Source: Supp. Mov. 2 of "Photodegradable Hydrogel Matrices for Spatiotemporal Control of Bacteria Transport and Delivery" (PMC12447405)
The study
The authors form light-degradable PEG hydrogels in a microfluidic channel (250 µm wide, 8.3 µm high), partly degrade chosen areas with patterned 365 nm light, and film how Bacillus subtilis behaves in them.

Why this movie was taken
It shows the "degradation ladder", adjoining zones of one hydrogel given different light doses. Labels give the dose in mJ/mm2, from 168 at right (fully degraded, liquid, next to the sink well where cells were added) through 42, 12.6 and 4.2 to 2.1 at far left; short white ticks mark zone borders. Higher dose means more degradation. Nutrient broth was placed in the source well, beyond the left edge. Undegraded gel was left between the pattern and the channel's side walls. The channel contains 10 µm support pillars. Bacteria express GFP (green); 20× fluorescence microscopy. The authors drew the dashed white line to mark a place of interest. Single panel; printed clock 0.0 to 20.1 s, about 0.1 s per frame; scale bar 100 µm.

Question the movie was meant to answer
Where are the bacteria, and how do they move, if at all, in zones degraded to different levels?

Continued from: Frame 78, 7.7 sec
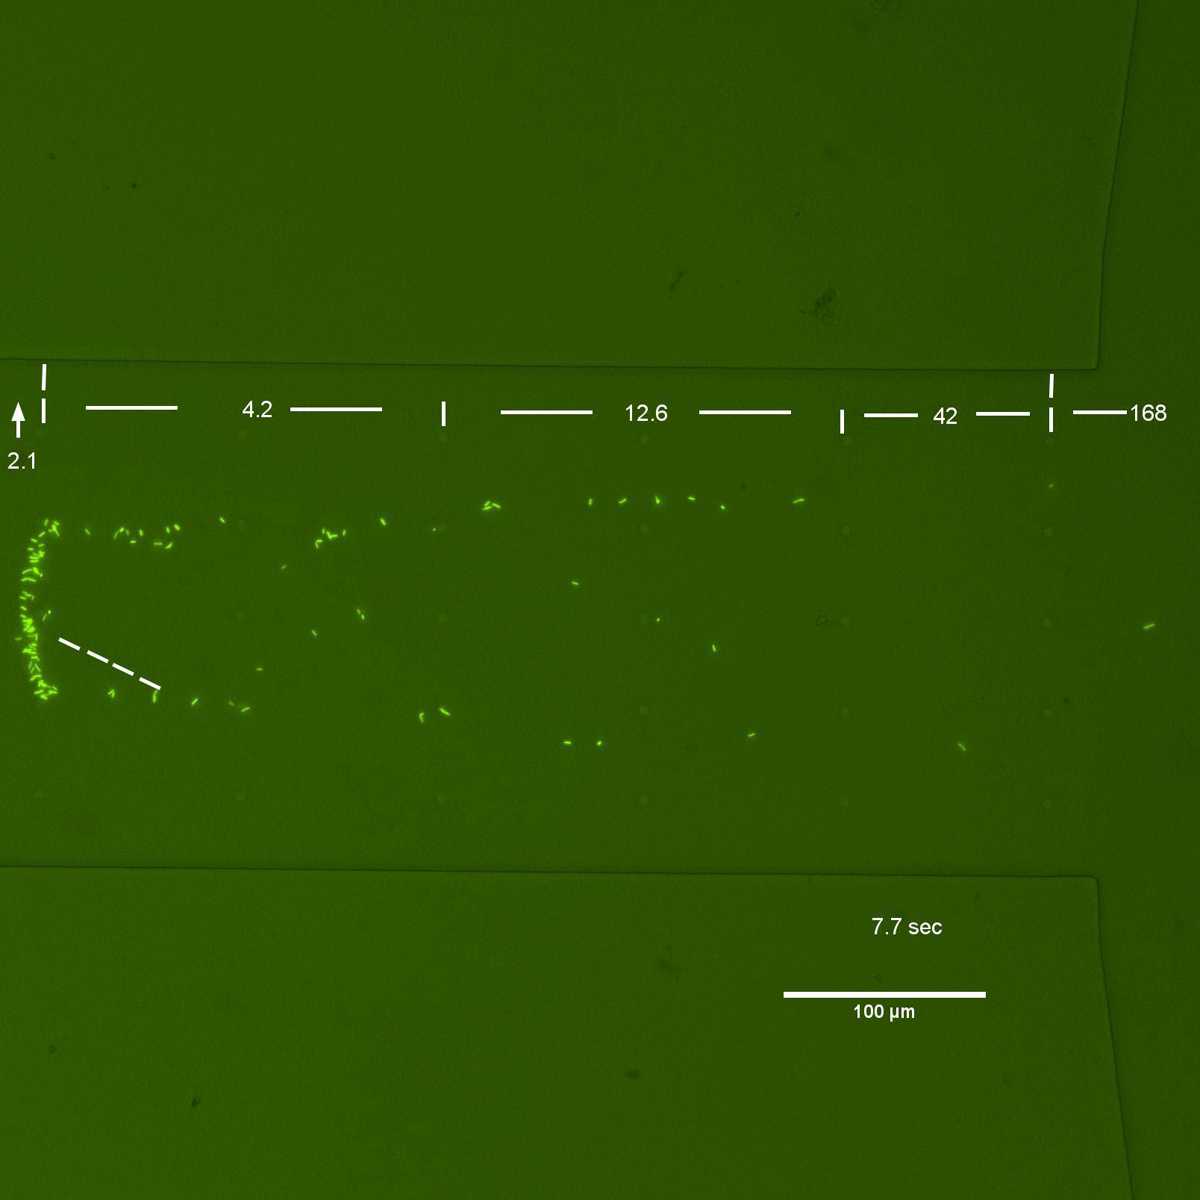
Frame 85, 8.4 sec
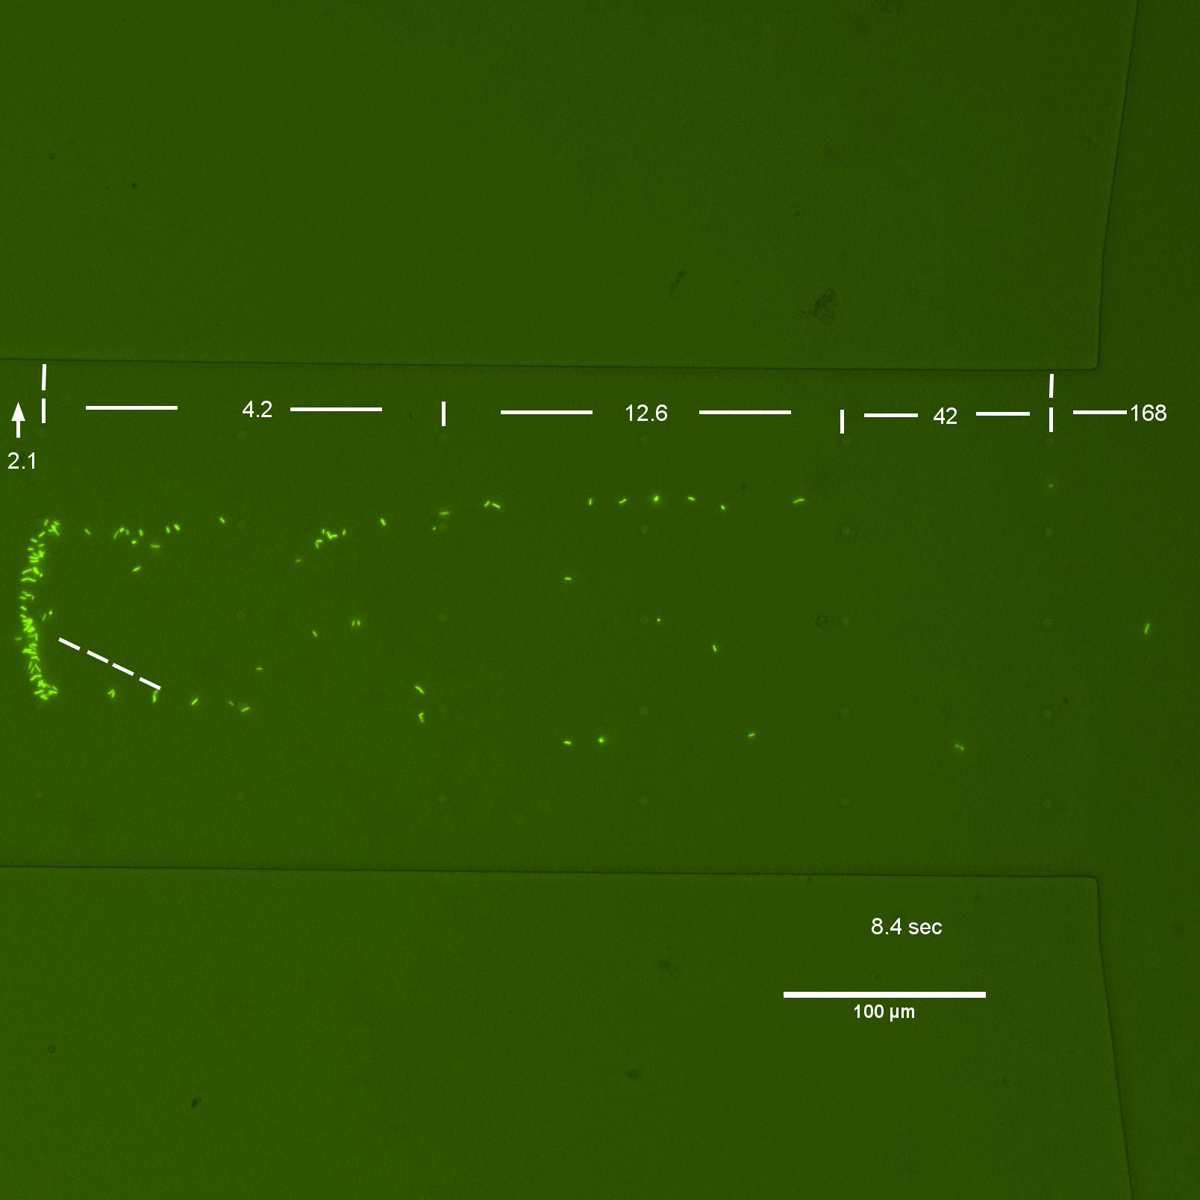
Cells that reach the firmer margins often leave again, so the lined sides look more like temporary traps than permanent ones. In 12.6, the runner sliding over the two stationary cells clears them by about 7.9 s and runs toward the source along the margin, at 35 µm/s at first and then about 30, reaching the 4.2 border. Both stationary cells remain exactly where they were, so the departing cell is the late arrival and not a neighbour knocked loose.

On the opposite side, the wobbling runner enters 4.2 but turns off the margin into the lane, keeping about 24 µm/s. A still cell there may have deflected it, or it turned spontaneously.

Deep in 4.2, the fast crosser has separated from the slow creeper and veered into the lane, about 153 µm inside at roughly 25-28 µm/s. That strengthens the case that this gel supports fast swimming at depth. The creeper, for its part, only reverses its heading and stays near the side, while the sinkward cell, some 80 µm away, makes 12 µm/s.

The pivoting 12.6 cell turns end-on again, and the 2.1 band does not advance.

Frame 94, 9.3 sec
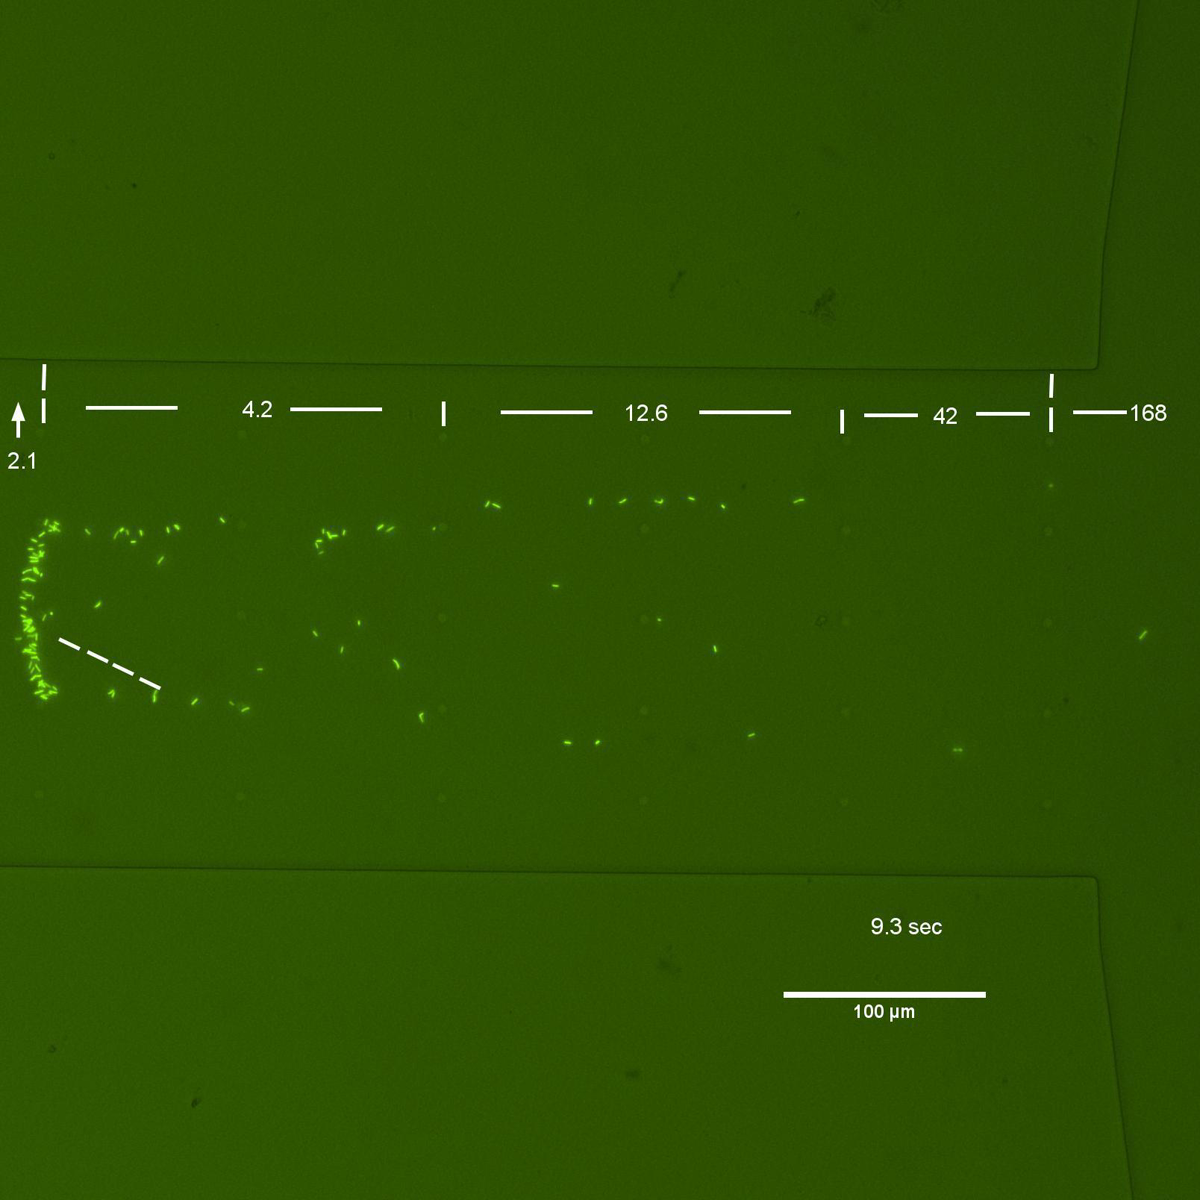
The 4.2 gel supports fast swimming almost to its end. The deep fast cell runs about 25 µm diagonally across the open lane at 28 µm/s, coming within about 30 µm of the 2.1 border without slowing, so any steep rise in resistance probably lies closer to that border.

Conversely, a cell can slow in the first stretch of 4.2. The wobbling runner falls from roughly 26 to 13 µm/s or less by 9.0 s, about 20 µm inside, then partly recovers as its rod swings. A reorientation or local snag fits better than a steadily stiffening gel.

Encounters have different outcomes. The cell that met a still neighbour leaves it at 16 µm/s; the margin runner covers 27 µm at 30 µm/s and comes up behind a large cell resting at the side of 4.2, the swimmer that stopped there at about 1.7 s. The sinkward cell reaches the side cluster at 12 µm/s.

The 2.1 band does not advance.

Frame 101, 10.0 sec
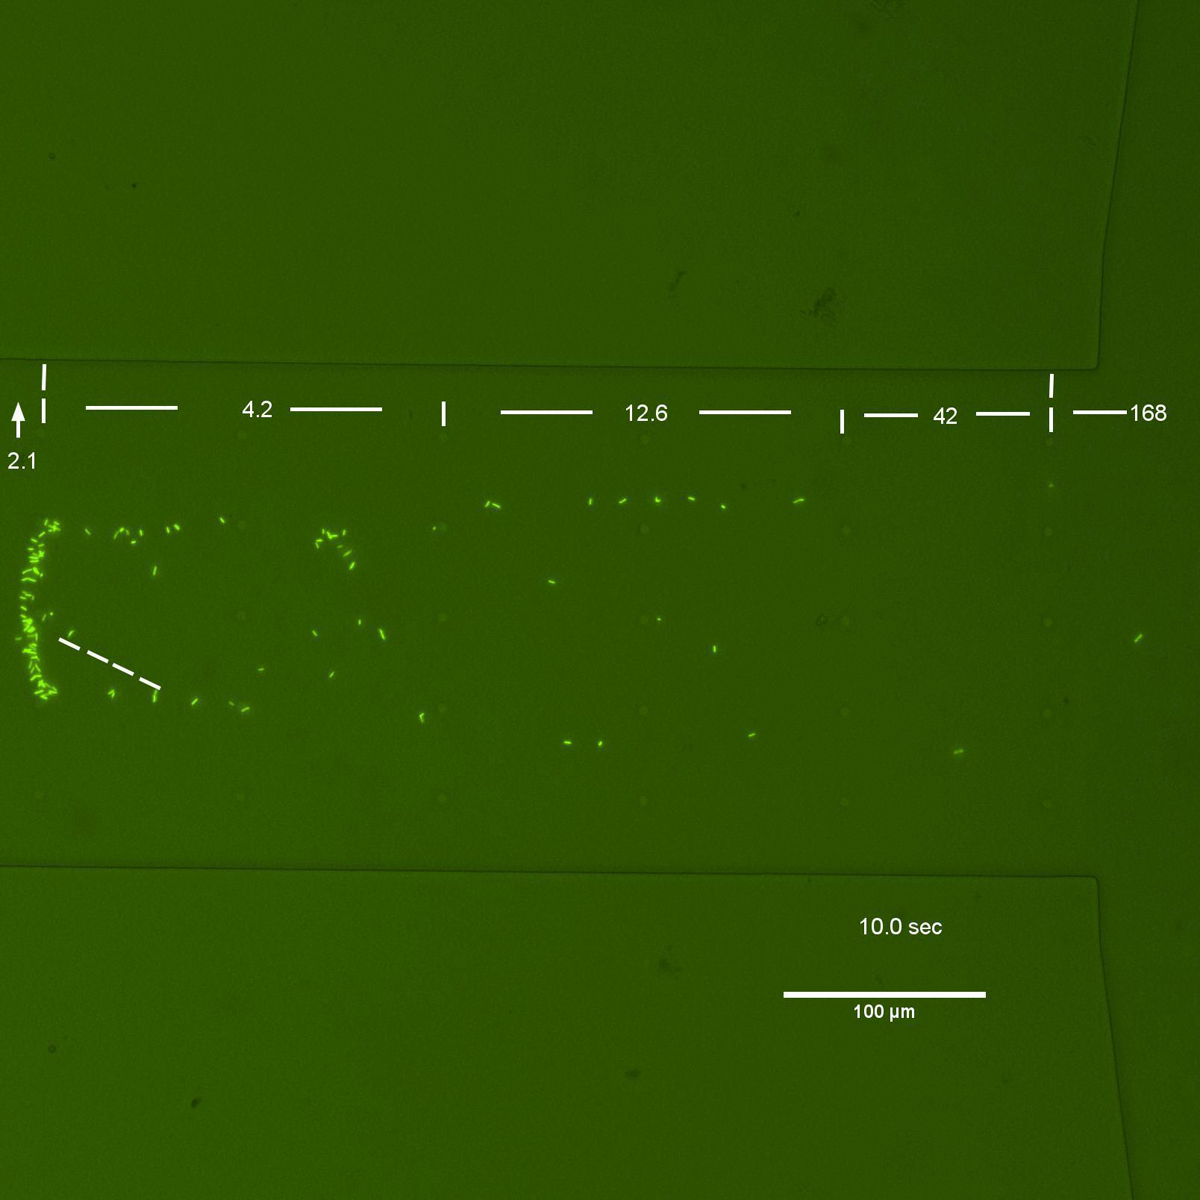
The 4.2 gel stays permissive to within about 13 µm of the 2.1 border: the deep fast cell covers another 19 µm at 27-28 µm/s, heading for the packed band without slowing. Any barrier must therefore be sharp. A slow cell farther from that border makes only about 9 µm/s, turning away from the side, so its pace cannot come from dose alone.

At the lane's side, a swimmer arrested for more than seven seconds resumes at full speed. The large cell that stopped there early in the movie sets off as the margin runner comes within about a cell length, and leads it off at roughly 35 µm/s, its earlier swimming pace; the two travel nearly end to end for about 0.3 s, then separate near the cluster. Each covers roughly 20-25 µm. The close approach may have dislodged it, or the timing may be chance. The sinkward cell, meanwhile, skirts the cluster's edge at 12-14 µm/s without lodging.

The wobbling runner crosses the lane at a steady 23 µm/s, supporting a local snag or reorientation behind its earlier slowdown. Three other mid-lane cells in 4.2 remain still nearby, and the 2.1 band does not advance.

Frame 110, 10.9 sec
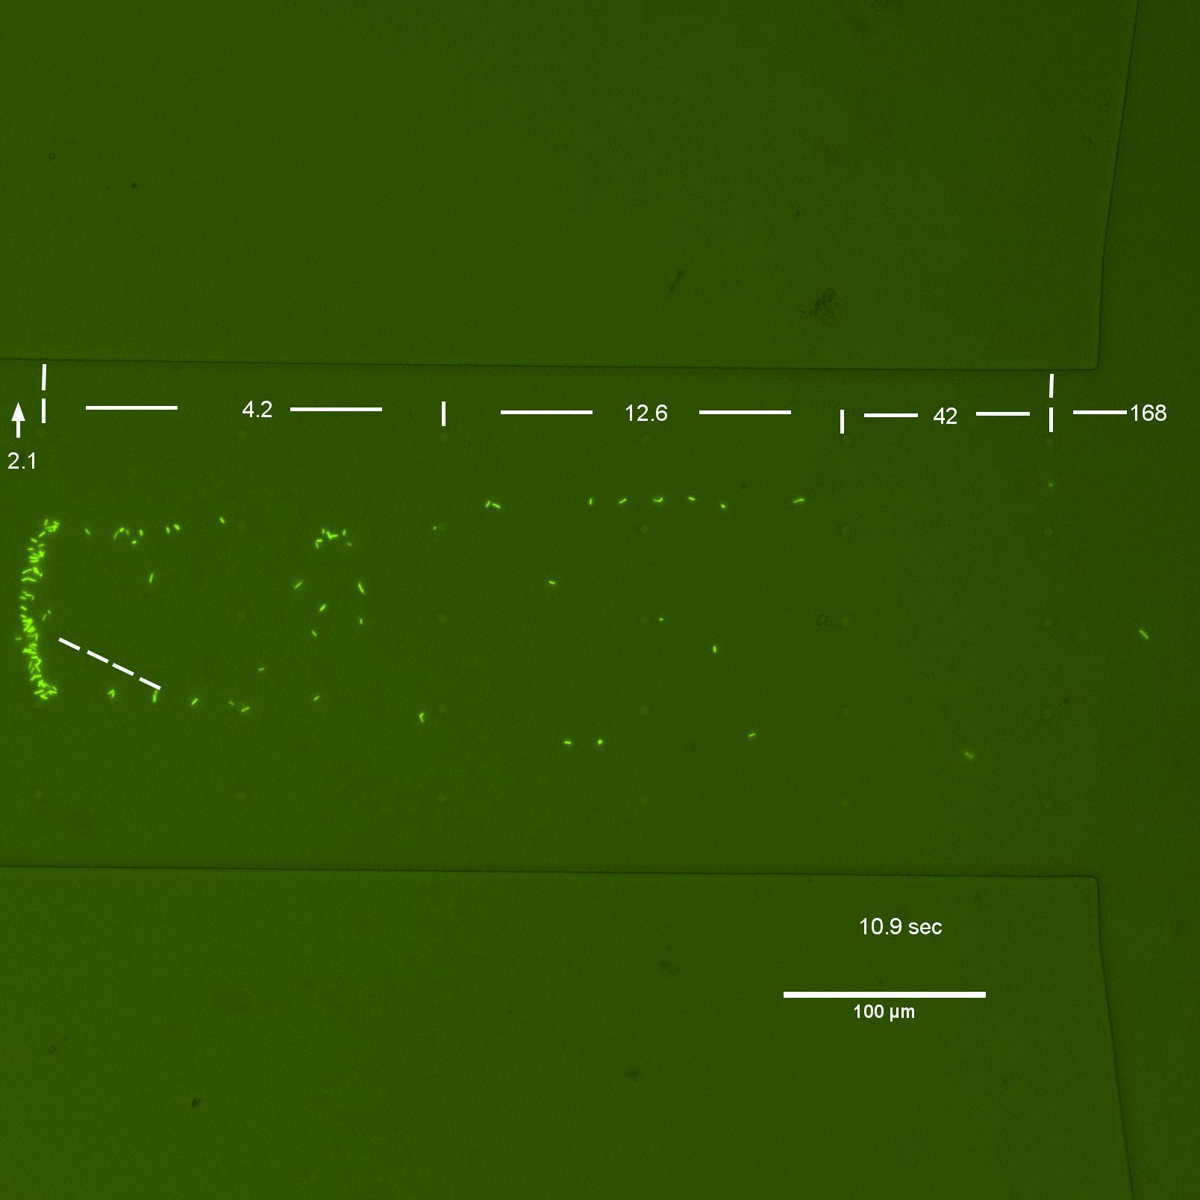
The 2.1 border stops a swimmer that had met little resistance anywhere in 4.2. The deep fast cell runs its last 15 µm or so at about 27 µm/s, then by 10.8 s merges with the packed band, and no cell appears beyond. So the passable-to-impassable change probably falls within a few micrometres, perhaps where remaining crosslinks still form a continuous mesh too tight for a cell body. A slow creeper and a fast runner have now ended in the same band, so it grows, at least partly, by single arrivals; lodging in gel or in neighbours would look the same.

The two cells that left the lane's side both cross into the open lane, on slightly diverging headings at about 28 and 32 µm/s. The wobbling runner passes a motionless cell at 27 µm/s. If both lie at the same depth of the 8.3 µm channel, a broad patch of stiff gel is unlikely to hold the still one, and adhesion or inactive flagella fit better. The sinkward cell lingers at the cluster's edge, turning. The cell that slipped off the side nears the opposite margin at 15 µm/s.

The 168 and 42 cells still swing their axes with little travel.

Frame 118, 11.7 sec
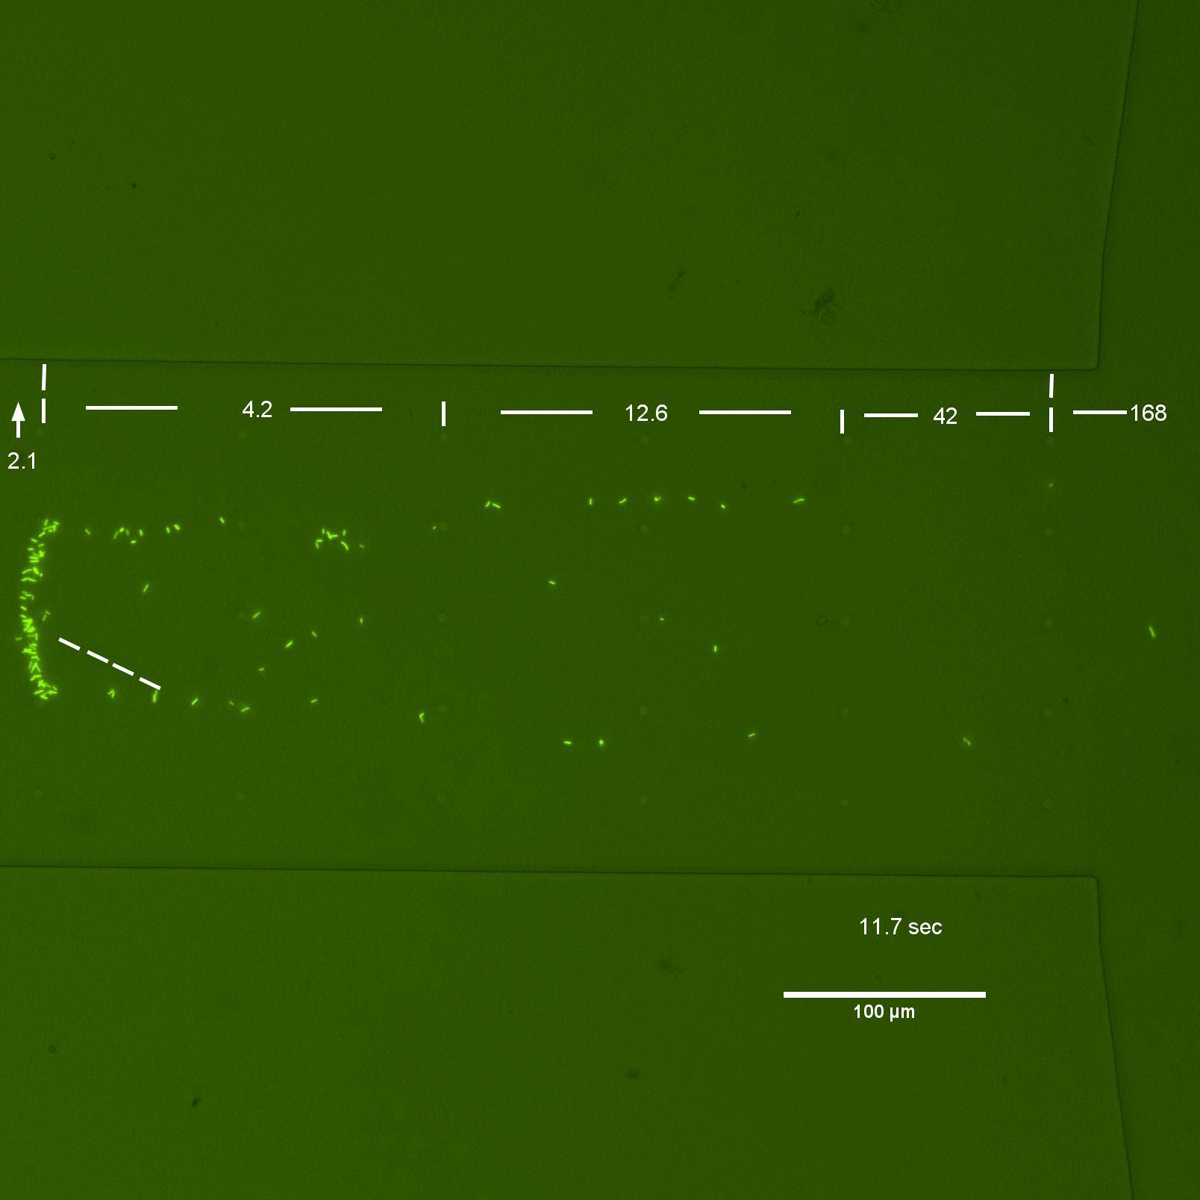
The cluster at the side of 4.2 is turning over. The wobbling runner crosses the rest of the lane at a steady 27-28 µm/s and reaches the cluster's edge by 11.7 s. The small sinkward cell, which had lingered at that edge for about a second, shifts some 7 µm sinkward, starting while the runner is still 10 µm or more away, so it moves itself rather than being pushed. Whether the newcomer lodges or only pauses is still open.

The two cells that left the side earlier each cover about 25 µm at 30-32 µm/s, heading sourceward and across. One passes within a few micrometres of a motionless cell at about 11.3 s with little loss of pace. This is a second such pass beside a different still cell; it hints at adhesion or inactive flagella, although a swimmer could be passing above or below through different gel.

The slower cell that crossed the lane after slipping off the opposite side advances only about 2 µm and stops by roughly 11.2 s, as expected if this margin is firmer too. Deep in 4.2, a creeper keeps 6-7 µm/s. No cell runs in 12.6 now, and the 2.1 band does not advance.

